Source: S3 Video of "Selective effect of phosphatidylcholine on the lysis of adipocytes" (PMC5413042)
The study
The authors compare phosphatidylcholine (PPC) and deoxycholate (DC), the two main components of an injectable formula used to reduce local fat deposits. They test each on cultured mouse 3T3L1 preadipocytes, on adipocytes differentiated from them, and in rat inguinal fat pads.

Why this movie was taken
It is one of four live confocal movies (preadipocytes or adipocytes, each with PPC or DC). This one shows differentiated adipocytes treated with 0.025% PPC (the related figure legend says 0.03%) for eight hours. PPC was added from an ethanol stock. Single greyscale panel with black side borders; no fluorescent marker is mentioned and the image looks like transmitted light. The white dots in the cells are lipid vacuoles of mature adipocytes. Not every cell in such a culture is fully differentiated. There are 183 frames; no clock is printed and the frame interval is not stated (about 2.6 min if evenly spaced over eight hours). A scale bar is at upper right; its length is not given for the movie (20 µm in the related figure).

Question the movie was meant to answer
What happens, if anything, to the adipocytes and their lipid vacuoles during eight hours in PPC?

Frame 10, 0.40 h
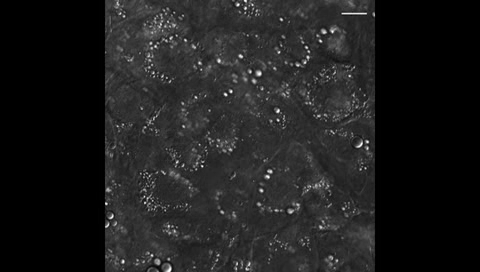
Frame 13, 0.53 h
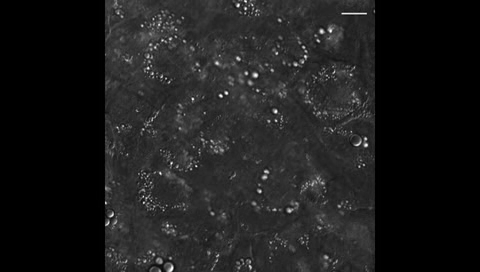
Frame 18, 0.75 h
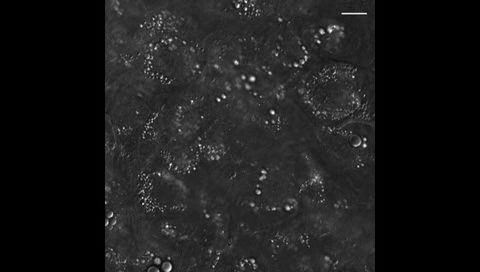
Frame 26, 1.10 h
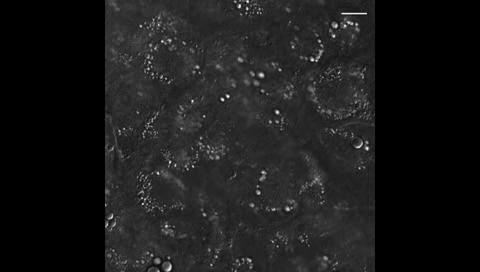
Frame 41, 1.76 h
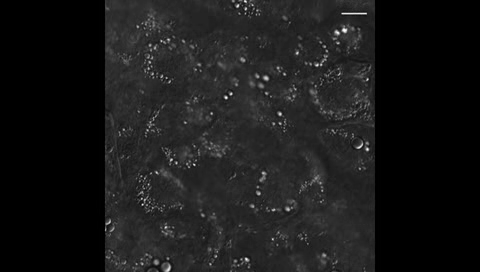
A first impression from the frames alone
Droplets lock into a fixed formation by about 0.4 h, hours before the sheet stops moving. Frames: between 0.00 and 0.31 h the inner droplet and its companions change relative positions. From about 0.40 h the same motif (one large, two medium, a column of tiny droplets) keeps almost the same spacing and layout to 8.00 h, though the cell is carried back and forth until about 3.6 h. Established: droplets in living cells usually jiggle and make motor-driven moves that need ATP. Inference: intracellular transport may fail, or the cytoplasm may gel, within the first half hour, so much later motion could be passive carriage of cells that are already inert. The notes date the arrest to 3.8-4.8 h. At about 2.6 min per frame, fast jiggle about a fixed site would be missed.

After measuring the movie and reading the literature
Fat droplets freeze in place within an hour
In one film of fat cells in phosphatidylcholine, droplets in 16 of 17 cells largely stopped moving relative to one another within an hour while the cells were still being shifted about, whereas only 2 of 15 fat cells in the deoxycholate film had done so; why they stop is untested.

First, what is missing. The files hold no vehicle movie, no second PPC-adipocyte movie and no energy or viability signal. The stop in droplet motion is seen; its cause is not.

Living fat cells shuffle their lipid droplets. In the cell the first reader picked, spacing changes until about frame 10. From frame 11 (0.44 h, if frames are even) distances vary by about a tenth of a pixel while the group is carried 7 px, then 17 px more, by frame 82. A distortion of about 10% remains.

I then counted cell-sized groups. In PPC, 15 of 17 lock by 0.7 h and 16 of 17 by 1 h; one locks only at 3.4 h. In the deoxycholate adipocyte movie 2 of 15 lock by 1 h and 11 of 15 after 2 h. A stricter cut gives 14 of 17 and 1 of 15 by 1 h. The groups share a dish, so this is one movie against one. Preadipocytes do not lock but have few droplets.

One control came out against my first measure. Blurring the deoxycholate movie raises its pattern match from 0.73 to 0.84 or 0.93, so a focus change could imitate a lock. I therefore tested focus. Droplet width in PPC stays constant through the lock; the sharpest patches still go from 0.46 to 0.86, against 0.53 to 0.64 in deoxycholate; and tracked neighbour distances fall from 0.82 to 0.20 px per 8 min, against 0.86 to 0.51, a contrast that survives equal blurring. Probable keyframes leave the layout unchanged, and equal frame lag keeps the contrast.

Other limits: deoxycholate cells also slow over 8 h, some right-hand cells change shape until 1-3 h, and background texture fades by 22% by 0.75 h.

The likeliest reading is early injury that halts active transport, with cells later carried passively. Energy failure, cytoskeletal collapse and gelling cannot be separated. The paper's own data sit awkwardly with simple death: about 45% of the MTT signal remains at 8 h in PPC, and deoxycholate, which is at least as toxic there, does not stop the droplets. Ethanol or chamber stress remains open.

The paper uses the movies only for vacuole loss and shows 0 h and 8 h stills; Figs 1 and 2 and S1-S3 show no motion. The nearest opened paper shows that ATP loss stops lipid-droplet motion in a fungus; new here are the PPC-adipocyte case, its timing and the contrast with one deoxycholate movie. A review calls PPC the slow agent. Next test: vehicle, PPC and deoxycholate side by side at 1 s, with an ATP reporter and propidium iodide.

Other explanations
1. Stress in this dish unrelated to PPC (0.1% ethanol, cooling, illumination). About 30%. For: no vehicle movie; DC adipocytes slow too. Against: the other three movies show no abrupt arrest.
2. Settling after a disturbance (addition, refocus): early motion is abnormal and the locked state is ordinary. About 10%. For: jump between frames 3 and 4, large early carriage. Against: 11 of 15 DC cells still rearrange after 2 h.
3. Focus or compression as the whole cause. About 5%. For: blur raises the match strongly. Against: droplet width constant, sharp patches lock, pair tracking agrees after equal blurring, motif survives probable keyframes.
4. Different frame intervals. Unlikely alone: at equal 3-frame lag PPC rises 0.63 to 0.93 over frames 3-17, DC 0.80 to 0.85.

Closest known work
NEAREST OPENED: PMC4895713 (passages): lipid-droplet random motion needs ATP in a fungus; CCCP also stops peroxisome motion in mammalian cells. Same kind of arrest. Left as new: an early droplet arrest in PPC-treated 3T3-L1 adipocytes, its timing, and the contrast with one DC movie.
PMC5413042 (source, opened): same movie; vacuole loss and death at 8 h, not motion.
PMC3261832 (passages): PPC causes apoptosis of 3T3-L1, deoxycholate membrane lysis; viability at 24 h, no droplet motion in the passages read.
PMC8988282 (passages): review; DC fast, PPC 24 h or more. Doses and settings not matched to this movie.
Not opened, abstracts only: PMC4850707 (solid-like cytoplasm on acidification), PMC5407891 (droplet fusion in live 3T3-L1), PMC6453443 and PMC13168754, both PPC and adipocyte apoptosis/lipolysis.

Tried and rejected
- Pattern match as sole evidence: rejected after the blur control; replaced by pair tracking, droplet width and sharp-patch tests.
- Codec freeze: layout unchanged across probable keyframes.
- Stage drift: regions move differently (some regional medians, e.g. 18.6 px at top right, may include mislinked droplets).
- Lock in every cell: 1 of 17 locks only at 3.4 h.
- Droplet loss: peaks above a fixed contrast fall 259 to 160 in PPC and rise 228 to 448 in DC, but noise-relative counts in PPC stay 223-264, so not claimed.
- First reader's date: good within one or two frames; L-M1 settles at frame 11, not 10.

